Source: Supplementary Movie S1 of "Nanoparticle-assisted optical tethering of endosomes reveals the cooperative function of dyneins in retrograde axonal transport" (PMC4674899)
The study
The authors grow dorsal root ganglion (DRG) neurons in microfluidic chambers, apply fluorescent cargo to the axon terminals, and film the endosomes that take it up, to study the dynein motors that carry them towards the cell bodies. Cargoes include Alexa dye, quantum dots (about 15 nm) or fluorescent iron oxide nanoparticles (30, 50 or 100 nm), all linked to the lectin wheat germ agglutinin (WGA), and the lipophilic dye DiI. Laser power and particle type are varied.

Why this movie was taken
It is one of two movies (S1, S2) cited for the basic description of endosome transport. Single greyscale panel, oblique illumination imaging of live axon segments hundreds of microns from terminals and cell bodies. Bright spots are labelled endosomes; the axons are not separately labelled. Which cargo is shown is not stated in the available text (probably WGA quantum dots or WGA iron oxide particles). The field is about 85 µm long. Scale bar length, frame rate and laser power are not given for this file; no clock is printed.

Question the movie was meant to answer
How do the labelled endosomes move along the axon, in which direction, how continuously, and do they leave their tracks?

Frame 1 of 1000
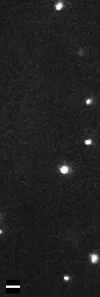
These DRG axons carry cargo from their terminals back to cell bodies hundreds of microns away, and each bright spot is an endosome that formed when a terminal took up the fluorescent label, probably a WGA-linked particle bound to surface glycoproteins. The axon shafts themselves are unlabelled. From other work, axonal microtubules lie with their plus ends toward the terminal, so dynein, walking toward minus ends with dynactin, hauls endosomes toward the cell body. Kinesins pull the other way, and an endosome can pause if its motors detach, oppose one another or meet an obstacle in the narrow axon. The movie asks which of these behaviours dominates and whether an endosome stays on its microtubule track.

At this moment about seven distinct endosomes, plus one or two faint ones, are spread sparsely along some 85 µm of axon. Because they are already far from the terminals, they have presumably been transported here. Their different sideways positions suggest several roughly parallel axons. The endosomes differ in brightness, probably because they hold different amounts of cargo, although the faint ones may simply lie out of focus. They are diffraction-blurred, so spot size does not give vesicle size. A single frame cannot show which are moving, or which way the cell bodies lie.

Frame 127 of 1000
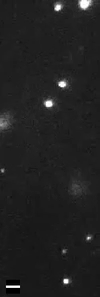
The endosomes travel in one shared direction, probably toward the cell bodies, as expected of dynein-led retrograde transport. Their common heading fits axons whose microtubules share one polarity, though direction alone does not identify the motor. The brightest mid-field endosome advances about 24 µm, steadily at first and then more slowly. It overtakes a dimmer endosome about 4 µm to the side, which slows nearly to a halt. That spacing supports separate, roughly parallel axons or branches. A third endosome nearby slows and then speeds up again. Such uneven progress could reflect motors detaching, kinesin opposing dynein or a local obstacle; this movie cannot separate these.

Two endosomes, one at each end of the field, barely move, so they are probably stalled or tethered, although surface-stuck label is possible. A newcomer from the presumed terminal side runs past the lower one about 1 µm to its side, merging with it briefly and then separating ahead, while the stalled one shifts by less than about 1 µm. A stationary endosome therefore need not block traffic, though one axon or two bundled axons would look alike here. I see no sustained reversal or clear departure from a track.

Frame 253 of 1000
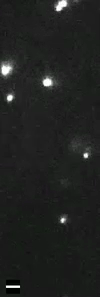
The endosomes still move mainly in the presumed retrograde direction, but each alternates runs with pauses. The leading endosome accelerates, covers about 23 µm and draws past the stalled one near the exit end, about 1.5 µm to its side; I cannot tell whether they share an axon. The dimmer neighbour that had nearly halted stays slow and slips back twice, by about 1 and then 1.5 µm, before it resumes its run. Others show a pause then a run, or a run fading to a near halt, so pausing is not simply tied to place or moment. Probably the balance of engaged dyneins, opposing kinesins and local drag shifts separately for each endosome.

The lower stalled endosome creeps about 4 µm toward the presumed terminals before it is lost at the edge of view, so it is not stuck label. The stalled endosome at the exit end moves by less than 0.5 µm meanwhile, so field drift does not explain it; kinesin or passive drift within the axon could.

A blurred endosome sharpens as it advances, probably by rising into focus rather than gaining cargo. The endosome beneath it shifts about 2 µm sideways, perhaps following a bent axon, so no track departure is clear.

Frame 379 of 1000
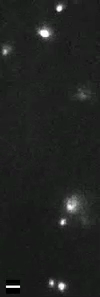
Retrograde traffic continues past endosomes that stay parked, so a stalled endosome does not close the route. One labelled endosome entering from the presumed terminal side advances about 25 µm, slows, then passes a parked one about 3 µm to its side. A larger, defocused endosome has followed it since soon after entry and now catches up, so the two images overlap while the first keeps a compact core. The 3 µm spacing and the different focus suggest separate axons, so neither pass proves sidestepping within one. The parked endosome stays within about 2 µm, consistent with tethering or disengaged motors.

Along the left margin, a faster endosome passes a stalled one at about 1–2 µm; the stalled one then restarts and gains about 7 µm in the same lane, so its halt was reversible. The mid-field endosome gains about 14 µm in uneven steps on a nearly straight path, with no clear departure.

The parked endosome near the exit vanishes and reappears in place, so brightness changes need not mean cargo loss. Quantum-dot blinking could explain this, but so could focus shifts.

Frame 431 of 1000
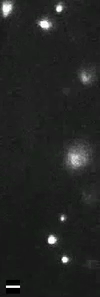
The endosomes keep heading in the presumed retrograde direction, with each one changing speed on its own schedule. Of two neighbours near the terminal-side end, about 3–4 µm apart sideways, one covers about 12 µm but slows to roughly a third of its early speed, while the other advances about 8 µm and speeds up at the end. The endosome along the left margin accelerates over about 12 µm as the bright one approaching the exit creeps only 2–3 µm. Opposite changes at the same time argue against a shared, axon-wide cause and probably reflect the motors engaged on each endosome and local drag. The parked endosomes at both ends remain parked, with no sustained reversal.

The bright creeping endosome almost goes dark and then returns on its path without obvious blurring, and a terminal-side endosome does the same. This favours blinking of a few quantum dots over focus shifts, without proving the cargo type. The large mid-field image, probably two overlapping endosomes at different depths, travels about 13 µm. Its compact core fades into the surrounding blur partway, either by leaving focus or by going dark, so its sideways shift is not a clear track departure.

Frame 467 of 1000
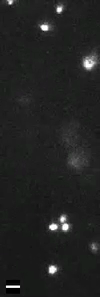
Each endosome still advances or pauses on its own schedule. At the terminal-side end, one endosome covers about 9 µm at nearly constant speed and draws level with its brighter neighbour, which gains only about 4 µm. They stay about 3.5 µm apart sideways, so they probably ride separate axons. The faster one is now about 2.5 µm behind the parked endosome and less than 1 µm off its line, a closer test of whether a stalled endosome blocks traffic. A newcomer follows the slower one's path, advancing about 6 µm, which fits repeated use of one route.

The bright endosome near the exit slips about 1.7 µm back toward the presumed terminals, then recovers about 0.6 µm, while the parked one beside it holds still, so field drift cannot explain it. Brief kinesin dominance or elastic recoil after dynein detachment could.

The large blurred mid-field image separates into two endosomes: the brighter one stalls, while a fainter one emerges ahead of it and moves on to lie about 6 µm ahead. They had therefore overlapped in view rather than forming one carrier. Another blurred endosome nearer the exit advances about 4 µm, mostly early. No endosome clearly leaves its track.

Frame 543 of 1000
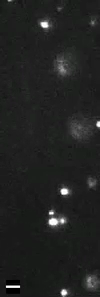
Moving endosomes now appear to pass stalled ones at very close quarters. The faster terminal-side endosome moves by the parked one about 0.7 µm to its side and advances about 10 µm, quickly at first, then almost halting. The parked one slips about 2.4 µm toward the presumed terminals and then starts to regain that ground, so it seems loosely tethered. The newcomer runs about 13 µm up to the stalled bright endosome and overlaps it; a dimmer spot then emerges about 2.5 µm ahead, in the newcomer's lane. Overlap leaves identities uncertain, but these spacings approach an axon's width, so dynein could be carrying cargo past on a neighbouring microtubule. Tightly bundled axons remain possible, as does a swap in which the stalled endosome restarts.

The large blurred endosome restarts late and gains about 9 µm, so its stall was reversible. The fainter one that had separated ahead of it covers about 19 µm and sharpens, probably nearing focus. Near the exit, the left-margin endosome apparently backs up about 4 µm, partly while dark, and then returns, the clearest brief reversal so far, consistent with temporary kinesin dominance or recoil.

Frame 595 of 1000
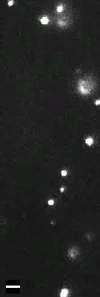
Stalls are proving reversible, and each endosome still switches state on its own. The loosely tethered terminal-side endosome has apparently restarted, gaining about 9 µm in uneven steps, so its motors were probably disengaged or opposed rather than lost. It now trails the one that had passed it, about 0.5 µm off that one's line. The leader stays slow, then speeds up just as the follower slows, which argues against simple queueing.

The bright endosome they left behind stays fixed while the dimmer one ahead creeps about 3 µm. Their brightness ranking flips, so the earlier swap cannot be excluded.

The two large blurred endosomes each advance about 12–13 µm. The rear one nearly halts late; the front one goes dark and reappears farther along, so it kept moving unseen, consistent with blinking. The left-margin endosome again backs up about 2.5 µm and partly returns, supporting brief kinesin dominance or recoil. I see no clear track departure.

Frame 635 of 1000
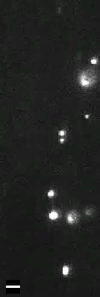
Two endosomes now travel in close tandem. The restarted, formerly tethered one gains about 14 µm against roughly 11.5 µm for the leader, closing their gap from about 4.5 to 2 µm. The follower probably shares the leader's axon or track, but they remain separate, so contact or queueing is not shown.

Along the right edge, another endosome steadily covers about 12 µm, passing the large blurred one about 2.5 µm to its side. That spacing and their different focus suggest separate axons. Among the blurred endosomes at the terminal-side end, a newcomer closes on a slower one and overlaps it. The two then lie in line about 3.5 µm apart, so it either overtook the slower one or prompted it to move.

Late on, the two slow bright endosomes, about 6 µm apart in nearly one lane, start forward at almost the same moment and gain about 1.5 µm together. The mid-field blurred one gains a similar distance over the same period. The parked exit endosome dims but its faint image stays within about 0.3 µm, so the whole field did not shift. Independent restarts that happen to coincide, or a local movement of the axon carrying both, remain possible.

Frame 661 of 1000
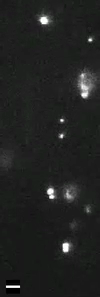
The tandem pair comes apart, so the two endosomes are neither fused nor pushing one another. After closing to roughly 1.7 µm, the follower stalls while the leader runs on, then slows, leaving a gap of about 4.4 µm. Each probably answers to its own motors and local drag.

Two close approaches now test whether stalled endosomes block traffic. A bright endosome advances about 5 µm to lie 1.6 µm behind the nearly stationary bright one, only 0.4 µm off its line. A dim one covers 6 µm and meets the rear of the large blurred endosome, which stays put. Neither has passed yet. Nearby, the right-edge endosome and the rearmost bright one each gain 6–7 µm steadily. The latter shows two lobes through most of this run, about 1.1 µm apart, and could be two endosomes moving together or one holding separated label.

Near the exit, a bright endosome reappears abruptly and stays fixed, probably a parked one returning from a dark state. No reversal or clear track departure is visible.

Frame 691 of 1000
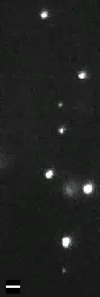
The large blurred endosome now reverses steadily, the longest backward run so far. It moves about 4–5 µm toward the presumed terminals before fading, while the brighter endosome at its rear goes forward about 5.7 µm and comes out ahead. Field drift cannot move neighbours opposite ways, so kinesin has probably taken over on the reversing endosome, though a different blurred one crossing there is possible. Their differing focus leaves separate, stacked axons open, so this pass does not prove sidestepping.

The other close approach stays unresolved: the two bright endosomes separate to about 2.4 µm, then only one spot remains, advancing. The rear one either went dark or overlaps its partner. In the tandem pair, the leader pauses, runs about 4.5 µm and slows again while the follower barely moves, so their gap exceeds 7 µm.

Near the right edge, an endosome vanishes briefly and reappears farther along its path, consistent with blinking. The rearmost bright one soon stalls as a newcomer closes to about 8 µm, nearly in line.

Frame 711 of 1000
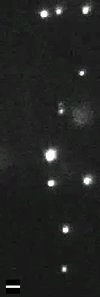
The same shifting balance of runs, stalls and reversals continues, and the reversal seen earlier gains support. The large blurred endosome reappears and, after a pause, moves about 3.5 µm further toward the presumed terminals. The brighter one that had passed it gains 2 µm, then slips back about 1 µm. Parked endosomes hold still, so field drift is excluded; opposing kinesins or local recoil could explain both.

The tandem follower restarts and covers about 5 µm toward its stalled leader, then slows sharply roughly 2 µm behind it. That is the second slowdown at this spacing, so a shared local obstacle or queueing now deserves more weight.

Of the two bright endosomes, a dim spot returns about 5 µm behind the one that ran on, creeps 2 µm and stalls. The missing partner had probably gone dark, so no pass is shown. The terminal-side newcomer blinks almost in place, and the two-lobed endosome splits briefly, then only one spot advances, with its partner perhaps dark.

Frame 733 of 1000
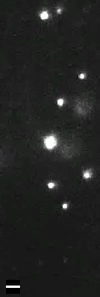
The two endosomes in the tandem pair finally meet, which weakens the idea of a fixed obstacle about 2 µm behind the leader. The leader shifts less than 1 µm while the follower holds, then closes the gap until only one spot can be resolved. The follower has probably caught up on the same or a neighbouring track, but blinking has been alternating between them, so one may simply be dark. Fusion and passing are unproven.

The large blurred endosome slips back slightly more, then turns and advances about 3 µm. Its long backward run was therefore temporary, consistent with dynein regaining control after kinesin dominance.

The two-lobed endosome shows both lobes again, about 1 µm apart, and covers about 6 µm before one disappears. Moving together at near-constant spacing suggests linked endosomes or separated label within one. The largest bright endosome gains about 3.5 µm, leaving its stalled partner behind. No endosome clearly leaves its track.

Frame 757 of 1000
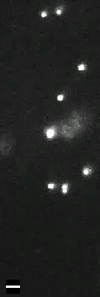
Two large blurred endosomes now travel toward each other, so direction is set on each endosome, not across the tissue. The front one is the endosome that had already backed up and turned; it slips back again by about 3–4 µm. The rear one is a different blurred endosome that has come up from the terminal-side end, and it advances about 5–6 µm until their blurs overlap. Parked endosomes at the exit hold still, so drift is excluded; kinesin or recoil has probably taken the front one back while dynein carries the rear one on. Both remain out of focus, so contact is unproven.

The largest bright endosome fades to a dim spot on its path, gains about 2.6 µm overall, then brightens again. Its cargo was therefore retained, supporting blinking of several quantum dots.

The two-lobed endosome advances about 5 µm, mostly late, and draws level with a stalled one about 4 µm aside, probably in another axon. Its lobes stay together through this speed change, about 1.4 µm apart at the end, strengthening the case for linked endosomes or one elongated carrier. No endosome clearly leaves its track.

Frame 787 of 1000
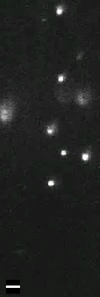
The close-meeting tandem pair was probably not fused: the single mid-field spot lengthens, then resolves into two endosomes. The rear one stays put while the front one runs to about 3.6 µm ahead on nearly the same line; the rear one then disappears, probably dark. Which was originally the leader is uncertain, so passing remains possible.

The two-lobed carrier advances steadily by about 10 µm, leaving the stalled endosome beside it and overtaking the right-edge one, which gains only 4 µm. Lateral spacings of 4 µm or more favour separate axons. Its lobes stay together until only one spot shows, so linkage remains plausible.

The two blurred endosomes that met now both advance, about 5 µm apart sideways. The front one's backward run was therefore probably temporary, and separate axons are likelier than contact.

One parked exit endosome slips about 1 µm toward the terminals while its neighbour stays put, excluding drift. The largest bright endosome goes dark, then returns about 1 µm ahead, consistent with blinking. No clear track departure is visible.

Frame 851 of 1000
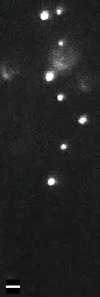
The sharpest demonstration so far is that a running endosome and a stalled neighbour can coexist. The largest bright endosome, dark at first, reappears and advances about 15 µm in all, speeding up as it passes the stationary mid-field one and then slowing. They stay about 3 µm apart sideways, so separate axons or branches are likely and no sidestepping is shown. The stationary one had gone dark and returned near its earlier position, supporting blinking; its former tandem partner pauses, then runs on for about 10 µm in total, so their states remain independent.

The right-edge endosome dims, stalls, then resumes, gaining about 10 µm. The two-lobed carrier has nearly halted, and once shows both lobes about 1.3 µm apart. Meanwhile a separate dim endosome comes up nearly the same lane from almost 8 µm behind, slows and stops about 1.3 µm behind it. Two independent endosomes can therefore imitate the two-lobed shape, which weakens the idea of a physical link and adds a second case of a follower halting close behind a stalled one.

Blurred endosomes also move ahead, the left-margin one mostly late, if it is the same one. Parked exit endosomes hold position, excluding drift. No sustained reversal or clear track departure is visible.

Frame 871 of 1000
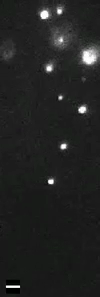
Retrograde runs continue alongside complete stalls. The blurred endosome near the right edge advances steadily by 7–8 µm and brightens strongly. Its image stays broad, so it has probably moved into stronger oblique illumination, or several blinking dots have switched on; nothing indicates that it gained cargo. It passes a dim, flickering endosome parked about 2 µm to its side, so traffic again continues past a stall, though depth and axon identity are unknown.

The large blurred endosome gains about 6 µm and overlaps the sharper one ahead, which slips back less than 1 µm, then advances 1–2 µm. Their different focus favours stacked axons over contact.

The sharp right-edge endosome, farther back, covers about 3 µm, mostly early. The largest bright endosome stalls, then runs about 2 µm late. Meanwhile the two-lobed carrier at the front of the terminal-side pair, the endosome behind it, the stationary mid-field one and the parked exit pair all stay put. Their neighbours' runs are therefore individual, probably reflecting each one's engaged dyneins. No clear track departure is visible.

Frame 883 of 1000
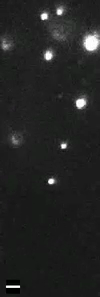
Endosomes near one another keep differing in motor state, and blinking hides some of that motion. The sharp right-edge endosome almost goes dark, then returns fully bright about 1 µm farther along and advances about 1.7 µm overall. It therefore kept its cargo and its track while unseen. The largest bright endosome and the bright blurred one near the right edge each run about 3–4 µm, slowing at the end. The two-lobed carrier and the endosome behind it stay fixed, which rules out drift.

A sharp spot lights up beside the bright blurred endosome, holds still about 2.5 µm to its side and fades as that endosome moves on. It looks like detached cargo, but it occupies the place where an endosome was already parked, so it is that endosome blinking on again. A dim spot farther behind creeps forward 1.5–2 µm before fading.

The large blurred endosome and the sharper core within it advance by about 1–2 µm together, so they may be one carrier or two travelling in step. No clear track departure is visible.

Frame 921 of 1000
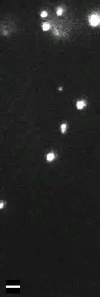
The sharper core leaves the large blurred endosome, so they were separate endosomes rather than one carrier. It runs about 10 µm, passes a parked exit endosome about 0.8 µm to its side and leaves view, while the parked one holds within about 0.3 µm and the blurred one stays put. It keeps its own line, so it need not have changed tracks to pass, but microtubules or axons this close cannot be told apart.

Motion restarts at the terminal-side end, so that stall was reversible and did not spread to neighbours. The two-lobed carrier at the front runs about 5 µm early, then stalls and again shows two lobes about 1 µm apart. The endosome behind it gains about 7 µm, partly while dark. The sharp right-edge endosome ahead of them slips less than 1 µm forward and back, so these runs probably reflect each cargo's own motors.

The largest bright endosome advances about 8 µm, also partly while dark, and slows about 3.5 µm behind a parked exit endosome, under 1 µm off its line; it has not yet passed. Their neighbours stay bright when these two go dark, which favours blinking over a focus change. The bright blurred right-edge endosome gains about 6.5 µm in two runs. No sustained reversal or clear track departure is visible.

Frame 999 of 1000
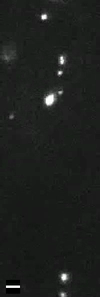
The closest pass yet occurs near the exit: the largest bright endosome advances about 7 µm, merges with the parked one, then appears ahead while a dimmer spot stays within about 1 µm of the parked position. Their lines lie less than 0.5 µm apart, so dynein probably carried it past on a neighbouring microtubule; a swap or bundled axons remain possible.

A second case follows mid-field. The two-lobed carrier restarts and runs about 19 µm with its lobes together, and a separate endosome follows it, ending about 4 µm behind. Both pass a small stationary endosome about 0.6 µm or less off its line. That one had gone dark and reappears within about 1 µm of its old place after they have gone by, which makes a swap less likely here. No abrupt sidestep is visible.

The rear terminal-side endosome gains about 16 µm, briefly while dark. The left-margin one covers about 25 µm, drifting 3 µm sideways, probably along a slanting axon. A blurred left-margin endosome instead retreats about 6 µm toward the presumed terminals, a sustained reversal that fits kinesin more than recoil; its neighbours advance, so drift is excluded. Overall, net retrograde runs broken by independent, reversible stalls dominate; occasional reversals occur, and no track departure is proven.

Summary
DRG axon terminals take up labelled cargo into endosomes, and dynein is known to carry such endosomes along microtubules toward the cell body. Here nearly all moving endosomes share one heading, presumably retrograde. Without a clock, timing is by frame and speeds cannot be given.

By frame 127 some endosomes had covered about 24 µm while others barely moved. Through frames 253–467 each ran, slowed or stalled on its own schedule, and runners passed parked endosomes. Stalls proved reversible: a loosely tethered endosome restarted by frame 595, followed another closely, then stalled by frame 661 as its leader ran on. A large blurred endosome backed up by 691, continued by 711, turned forward by 733 and slipped back again by 757 as another blurred endosome came up to it. Runs, stalls and dark intervals continued to frame 999, when another endosome retreated about 6 µm. Neighbouring endosomes went dark independently of one another, so blinking explains these intervals better than focus or illumination changes. Parked endosomes in the companion movies S2 and S4 (the latter DiI-stained) do not flicker on their own in this way. This favours quantum dots as the cargo here, without proving it. Independent changes in engaged dynein, opposing kinesin and local drag probably explain the motion, but no motor was visible. A purified dynein–kinesin system can produce runs, pauses and reversals by itself (PMC10662051), and the ends of microtubules can also make axonal cargo pause (PMC7873188).

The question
The movie answers partly. Direction is clear as a shared net heading (frames 127–999), although calling it retrograde rests on the study design. Continuity is also clear: motion is interrupted, with runs, slowing, long stalls and occasional reversals (frames 253, 543, 691–711, 757, 999). Whether endosomes leave their tracks is unresolved. Most paths are nearly straight, and sideways shifts could follow bent axons or come from defocus. Runners passed stalled endosomes about 1 µm or less to the side in several cases (by frames 127, 543, 921 and twice by 999), without an abrupt sidestep. This fits parallel microtubules already in use, or a switch too small to see, but axons and microtubules are unlabelled. Bundled axons remain possible, as do swapped identities in some of the cases.

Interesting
1. A two-lobed carrier keeps its lobes about 1–1.5 µm apart through runs and stalls whenever both are visible (frames 635–787, 921 and a late 19 µm run to 999). It could be linked endosomes or one elongated carrier sharing motors. However, by frame 851 a separate endosome closed from almost 8 µm behind to about 1.3 µm, imitating the same shape. Confidence in a physical link is therefore low to moderate. Two-colour cargo with a membrane marker, or correlative electron microscopy, would test it.

2. Nearby endosomes move in opposite directions simultaneously (frames 691, 757, 999). Direction is therefore probably set on each endosome, perhaps by kinesin on the same cargo. Confidence is high for opposite motion, low for kinesin. Acute kinesin inhibition, with microtubule polarity mapped by EB3 comets, would separate kinesin from recoil.

3. An endosome near the exit occupies nearly one place from frame 1 to about 940, with dark intervals, creeping only about 1.5 µm toward the presumed terminals while others run past. It could mark tethering, a local trap or permanently inactive motors. Confidence in parking is high to moderate, in any mechanism low. Imaging labelled microtubules, actin and dynein there, then disrupting actin, would help.

